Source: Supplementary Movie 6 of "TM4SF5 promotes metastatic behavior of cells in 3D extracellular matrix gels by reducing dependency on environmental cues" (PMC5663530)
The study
The authors embed human cancer cells, with or without the membrane protein TM4SF5, in three-dimensional extracellular matrix gels, vary the matrix and soluble factors, and film how the cells behave.

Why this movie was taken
It is part of a comparison of gel compositions and added factors. SNU449Cp cells (human hepatocellular carcinoma cells lacking TM4SF5, infected with control retrovirus) are embedded as single cells in a mixture of Matrigel and collagen I, with epidermal growth factor (EGF) added. Single panel, grey-scale transmitted-light (DIC) time-lapse, no fluorescent marker; 37°C, 5% CO2. One image every 30 min for 24 h; the printed clock runs from 00:00 to 001:00:00 (one day). Scale bar 100 µm.

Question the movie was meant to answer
How do the shape, movement and arrangement of these cells change, if at all, over 24 h in this gel with EGF?

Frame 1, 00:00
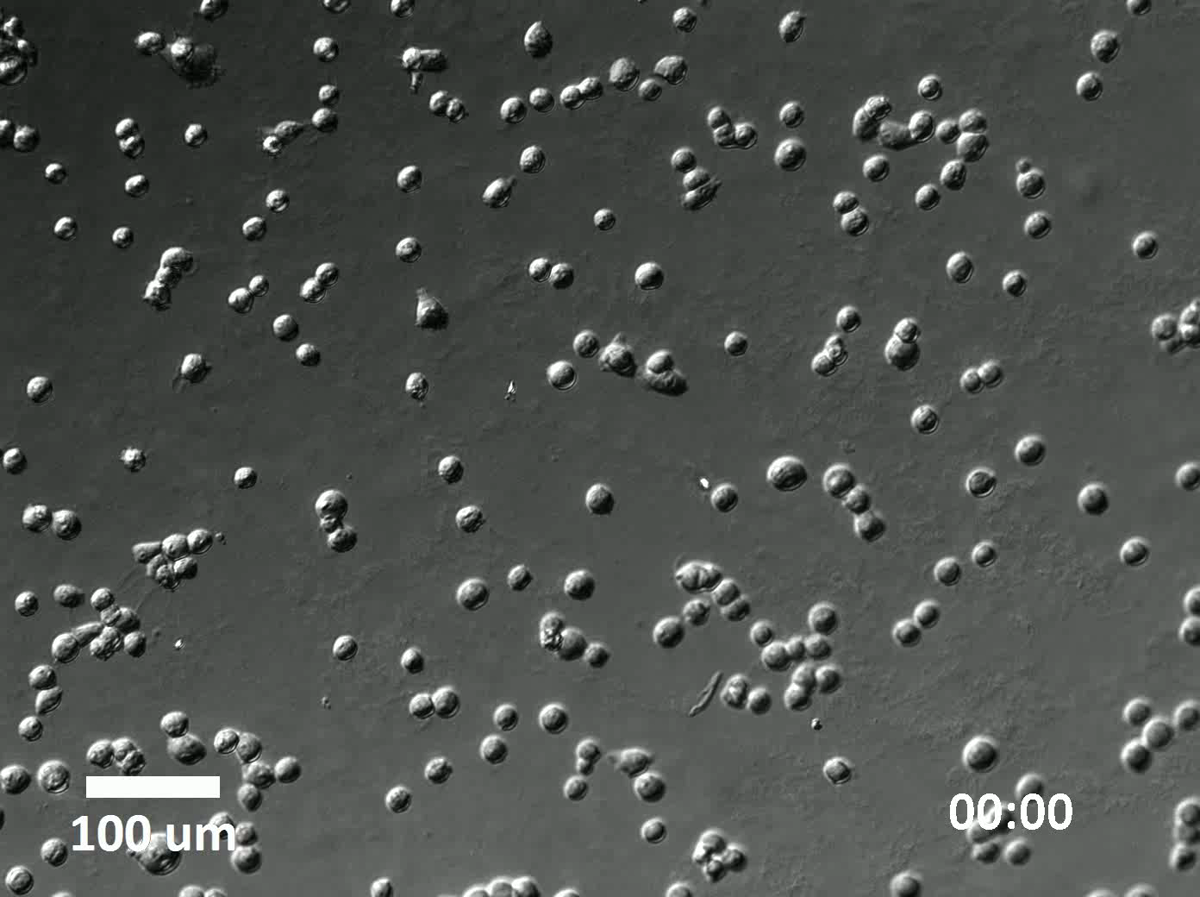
The cells here are SNU449Cp hepatocellular carcinoma cells without TM4SF5, set in a gel that offers them two kinds of foothold. Collagen I supplies fibrils that cells generally grip through collagen-binding integrins, and Matrigel supplies laminin-rich basement membrane material, bound by other integrins. Added EGF should activate EGFR, which in many carcinoma cells signals through Ras-ERK and PI3K-Rac to promote actin protrusion, motility and growth. Whether a cell spreads, crawls, joins its neighbours or stays put depends on how that drive balances against matrix adhesion, myosin contractility and cell-cell adhesion. The movie probes that balance over a day, with no marker to report signalling directly.

At the start, most cells have yet to polarise: they are smooth spheres roughly 15–30 µm across, as expected of detached cells whose cortical tension is not yet opposed by strong matrix adhesion. Many are single, but others already touch in pairs, short chains and small clumps, which probably reflects incomplete dissociation or chance settling rather than migration. A minority have flattened margins or short pointed extensions, so some have probably begun to engage the matrix before filming. A few rough, granular cells may be stressed or dying, though one frame cannot establish that.

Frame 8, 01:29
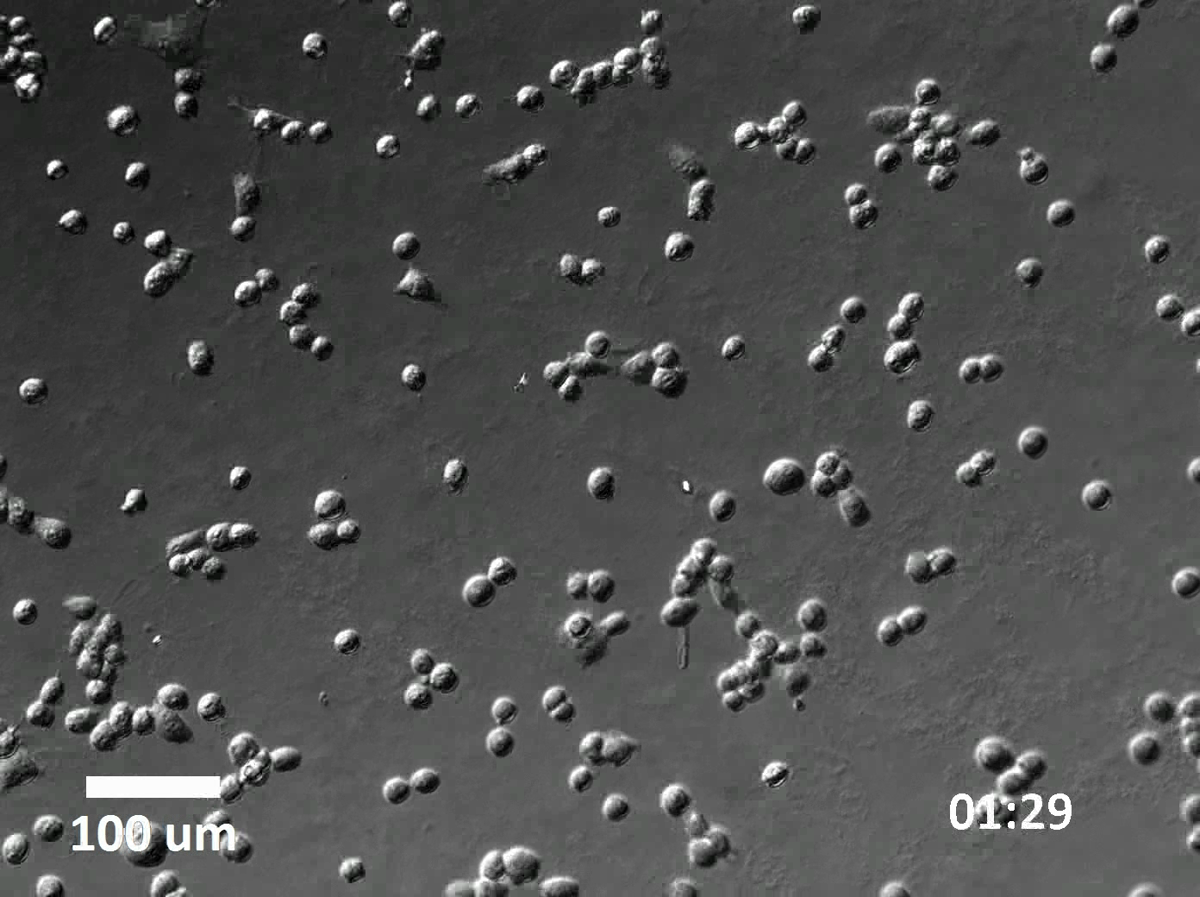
The cells are gathering into tighter groups within 90 minutes, mostly by moving together. Separate neighbours close gaps of roughly 10–20 µm: singles become pairs, a loose trio packs together, and the row of cells near the top draws into a compact chain. Their different directions argue against simple field drift. Division probably supplies a few pairs as well: one round cell becomes two smaller ones by 00:59 and another by 01:29, with no neighbour arriving and about the spread in area expected if volume is shared.

Most movers stay round, so classic crawling with a broad leading edge does not explain their travel. A minority do spread: one at upper left flattens into a broad sheet, and another stretches between two central clusters. Such adherent cells probably use integrins and actomyosin to pull on fibrils and on neighbours, drawing in less-spread cells. A few inert specks also shift 10–20 µm toward nearby groups while another hardly moves, consistent with local gel deformation, though fine unseen protrusions could contribute. Cadherins might then hold contacts. EGF may promote this, but there is no untreated comparison here.

The initial clumps, attributed earlier to chance or incomplete dissociation, may therefore include some formed by active gathering.

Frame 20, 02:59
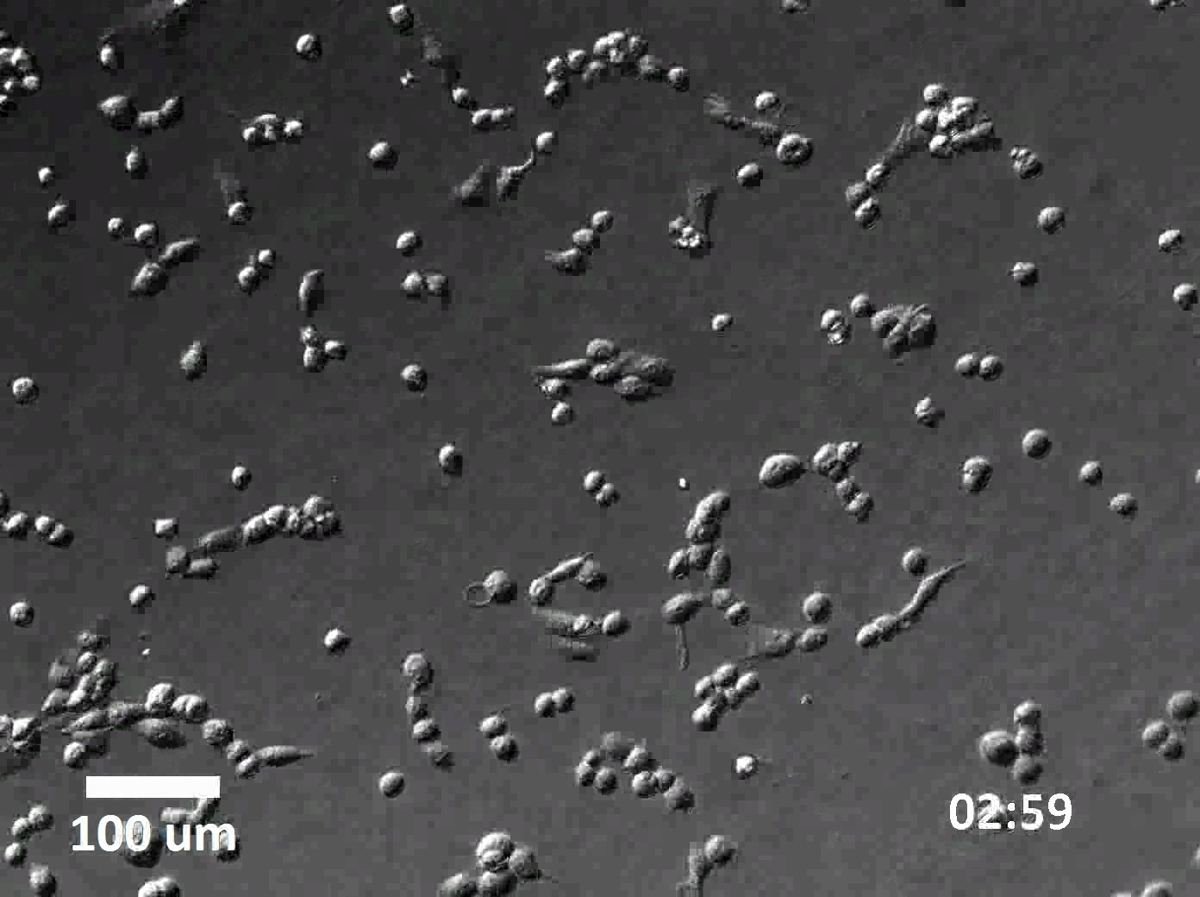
The SNU449Cp cells now rearrange their groups as well as enlarge them, so contacts seem strong enough to align neighbours but loose enough to break. The left-hand row bridges to a nearby trio by 02:29, and two pairs at right join into a chain whose leading cell stretches into a tapered spindle about 50 µm long by 02:59. Elsewhere a pair splits, one partner joining the next group, and the large central cluster opens into smaller chains. Elongated cells span many of these links, supporting traction by adherent cells, probably through integrins and actomyosin, with round neighbours towed or held by adhesion. Collagen fibrils under tension could guide the chains, but they cannot be resolved.

Two more isolated round cells each become two smaller ones by 01:59, with no nearby cell arriving, so division probably keeps adding a few cells. One of these pairs, at right, comes apart by 02:29 and stands about 35 µm apart, centre to centre, at 02:59, so new daughters need not stay attached. Many cells remain round, so the response is uneven.

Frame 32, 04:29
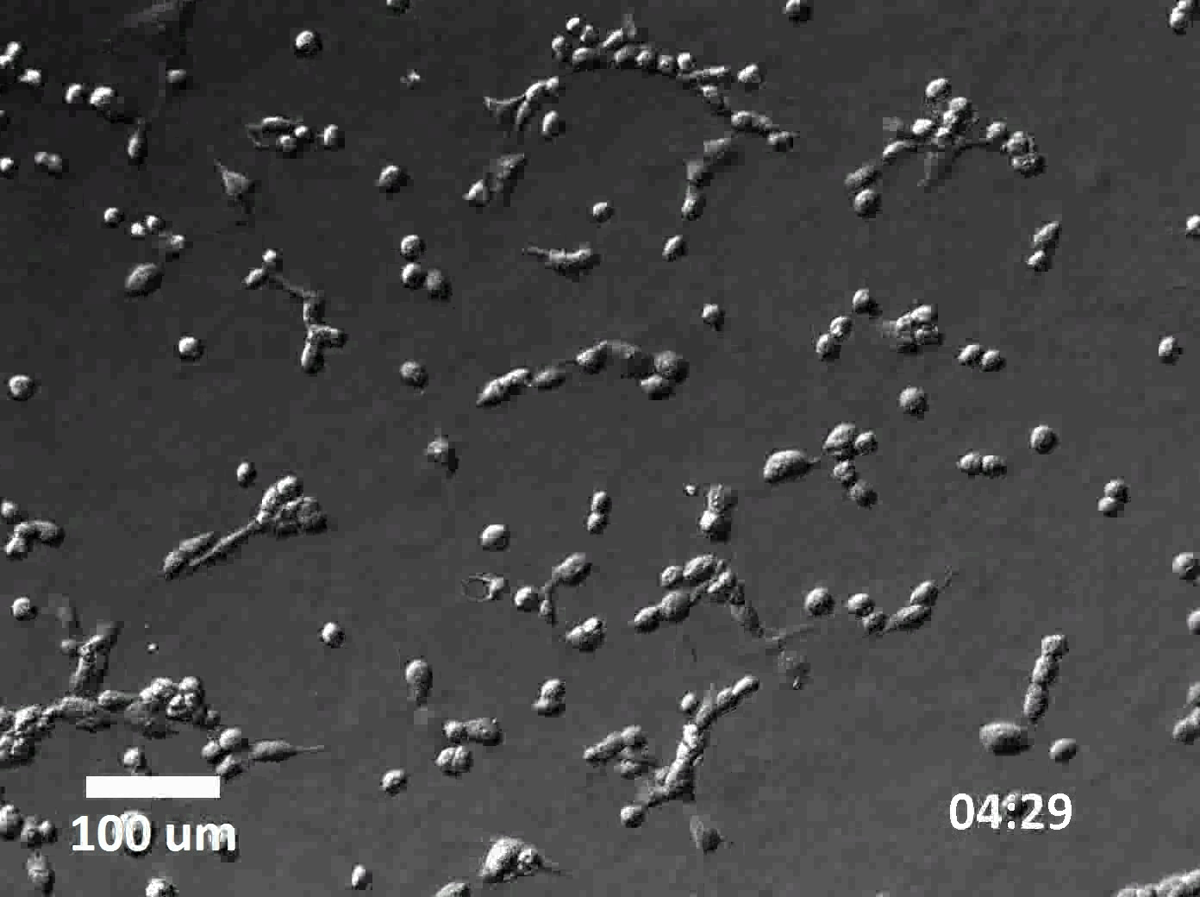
The SNU449Cp cells are now linking small groups into longer multicellular cords, but the network is still under negotiation. The upper arch joins neighbouring elongated cells into a line nearly 200 µm long, the central cluster draws out to about 150 µm, and two lower groups merge by 03:59 into a branched cord. Elongation without many added cells suggests that neighbours slide and realign, probably as actomyosin pulls against matrix and cell-cell contacts.

Links also fail quickly: a row joins the large central group at 03:59, yet by 04:29 the line has split and its upper cells are left behind. Tension probably exceeds adhesion there, or contacts are actively released. The 50 µm spindle at right shortens by 03:29 and later keeps only a thin tip, so its polarised shape was reversible. The two separated cells at right, probably sisters from the split seen at 01:59, meet again by 03:29 with no spread cell beside them. Traction by visibly spread neighbours cannot explain that approach; a residual bridge from division, fine protrusions or rounded migration could. Several singles stay round and nearly stationary.

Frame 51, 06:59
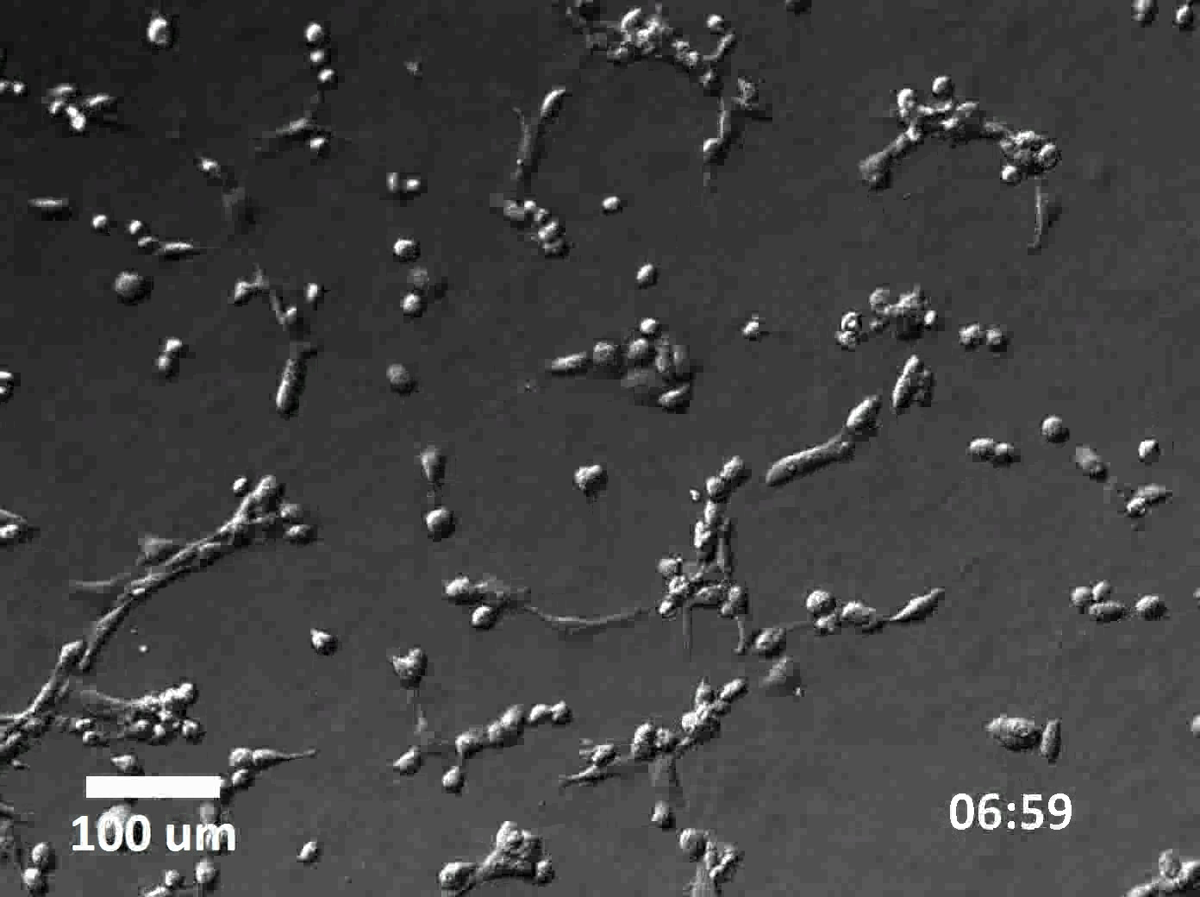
The SNU449Cp cells are now sorting their links into ones that hold and ones that give way. At lower left, the wedge-shaped group reaches the neighbouring cluster by 05:29, and the joint cord, roughly 300 µm long, persists to 06:59 as its cells become slender and aligned. Stretched cells on shared matrix probably carry its tension, perhaps along collagen they have aligned, though no fibrils are resolved.

Elsewhere the balance tips the other way. The central line gathers into a compact cluster by 05:59, shedding its end cell, as if cell-cell pulling overcame the anchorage keeping it extended. The group below it becomes a hub, joined to its left-hand neighbours at 05:59 by a plump elongated cell; by 06:29 that link is a faint strand, and it remains thin and curved at 06:59. This could be a stretched cell, a trailing process or pulled matrix. The top arch also loses its left limb by 06:29. Several singles still stay round.

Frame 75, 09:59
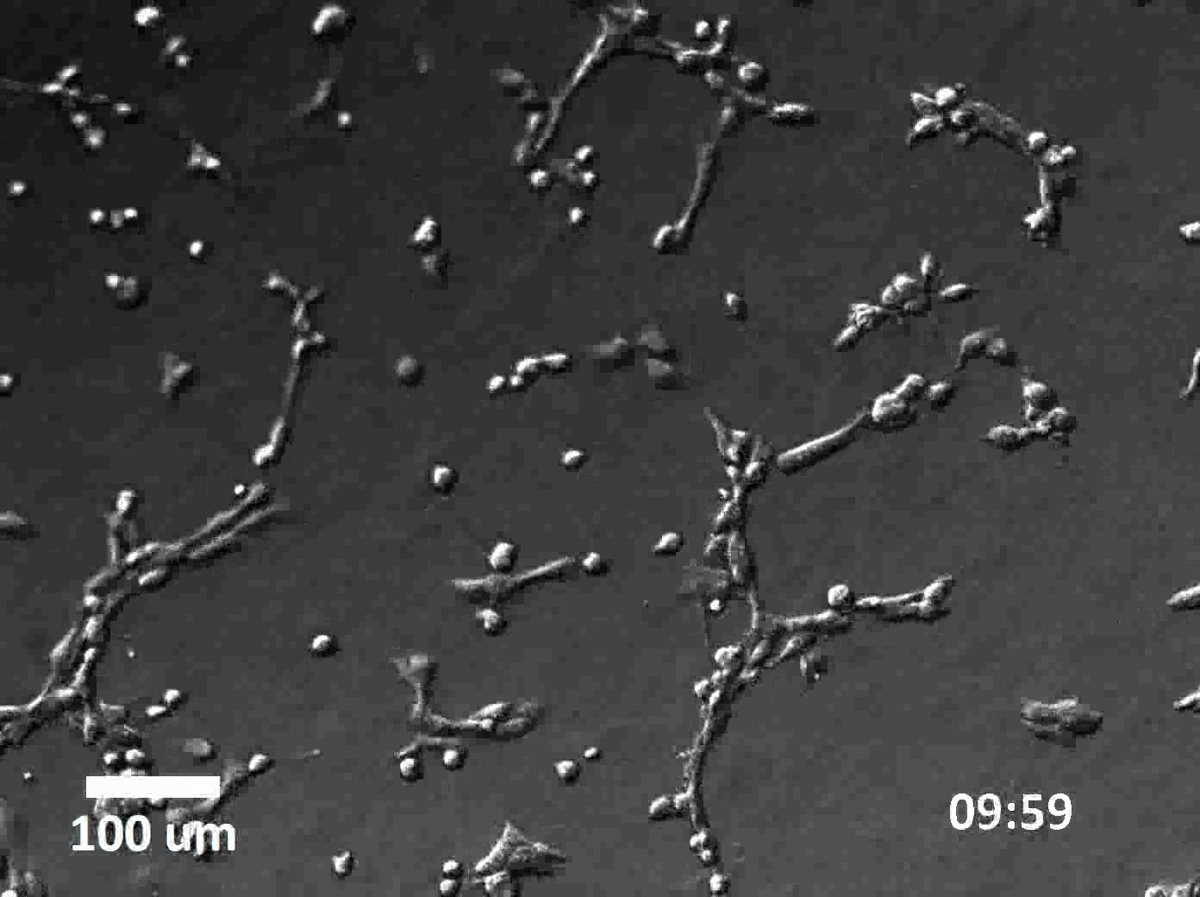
The SNU449Cp cells are now joining local cords into a branched network. Loose cells between the central hub and the lower cord help narrow the gap by 08:29. By 08:59 these two and the right-hand chain share a Y-shaped junction, which persists to 09:59 while its cells become slender and aligned. Three-way pulling along shared matrix could stabilise such a node, probably through integrins, actomyosin and cell-cell adhesion. The hub's top also comes up against the separate right-hand cord from about 08:59, giving it a second contact.

Attachment remains a trial process. A stretched cell from the upper central cluster reaches the hub's top at 08:29 but has let go by 08:59. The left-hand string touches the lower-left cord around 08:59, then shows a gap at 09:59, whereas the top arch regains its left limb. The thin curved strand is gone by 07:29, favouring a retracting or broken cell process over lasting matrix.

The central pair that arose at 01:59, probably by division, had bunched into one compact body and is two cells again by 07:29. The cells then separate, and one moves down to the left group by about 09:29, so an early division may feed the network hours later.

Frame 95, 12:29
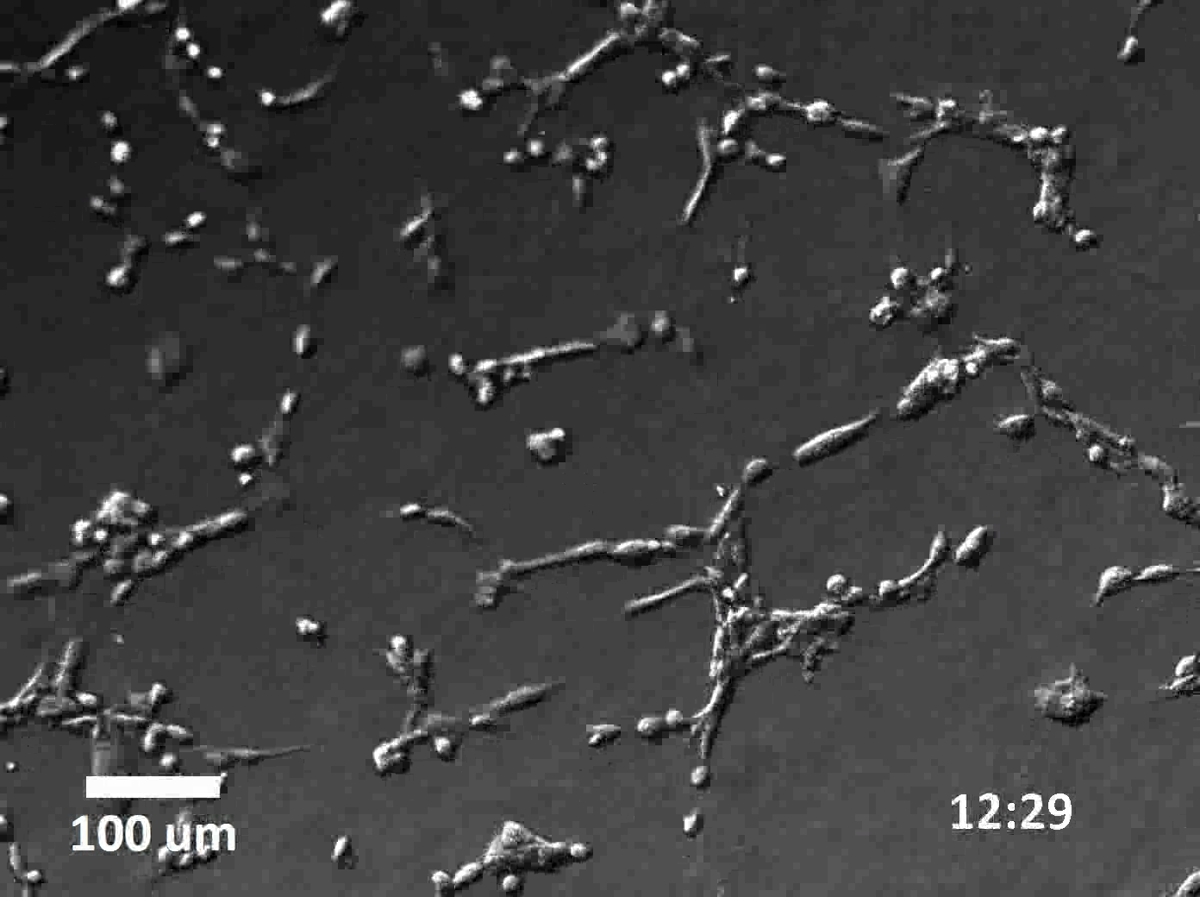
The SNU449Cp network is turning over: cords still form, but even long-lived ones now break and pull back into nodes. The central row reaches the hub's top through a string of cells by 10:29, thins to a single fine strand by 11:29, and has parted by 11:59. Stretching to a strand before failure suggests that contractile pull from both ends, probably actomyosin, outlasted adhesion. The hub's top also comes away from the right-hand cord by 10:59. Meanwhile the small group left of the hub draws out into a cord and docks by 11:29, is barely in contact at 11:59, and is joined again at 12:29.

The Y-shaped node survives and thickens as cells crowd into it, while its lower stem parts at 10:59, is bridged by 11:29, then breaks and shortens, leaving round cells behind. At right, a chain lengthens toward neighbouring cells.

The lower-left cord, which I had listed among links that hold, gathers into a compact cluster above and a separate group below by 12:29, so its stability was only temporary.

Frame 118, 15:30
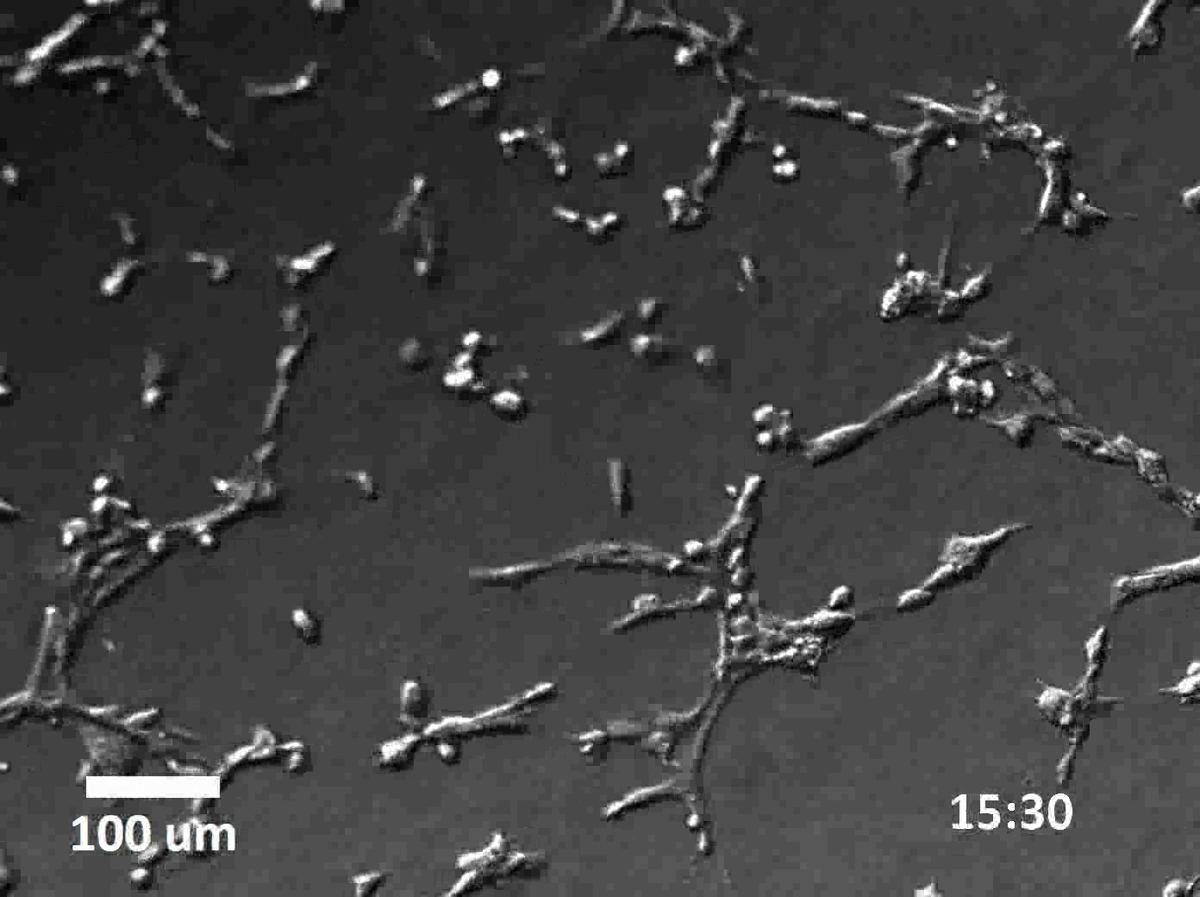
The SNU449Cp cells are now rebuilding broken cords, sometimes along the same path. The hub's left arm loosens into beads by 13:00 and opens a wide gap by 13:59, its inner cells rounding up at the hub, then reconnects between 14:30 and 15:00 and is slender again at 15:30. Regrowth on the old line suggests that the matrix retains a track, probably collagen aligned by earlier pulling or residual processes, though neither is resolved.

The cluster and group left by the split lower-left cord also rejoin, from about 13:30, as several parallel cells; that split, too, was temporary. The two top arches connect around 14:30.

Cells also change partners: the hub's upper tip reaches toward the right-hand cord by 13:59, then its end cells detach and round up beside that cord by 15:00. The hub's right arm keeps only a thin strand, and the central row fragments, so contractile pull probably still exceeds adhesion there.

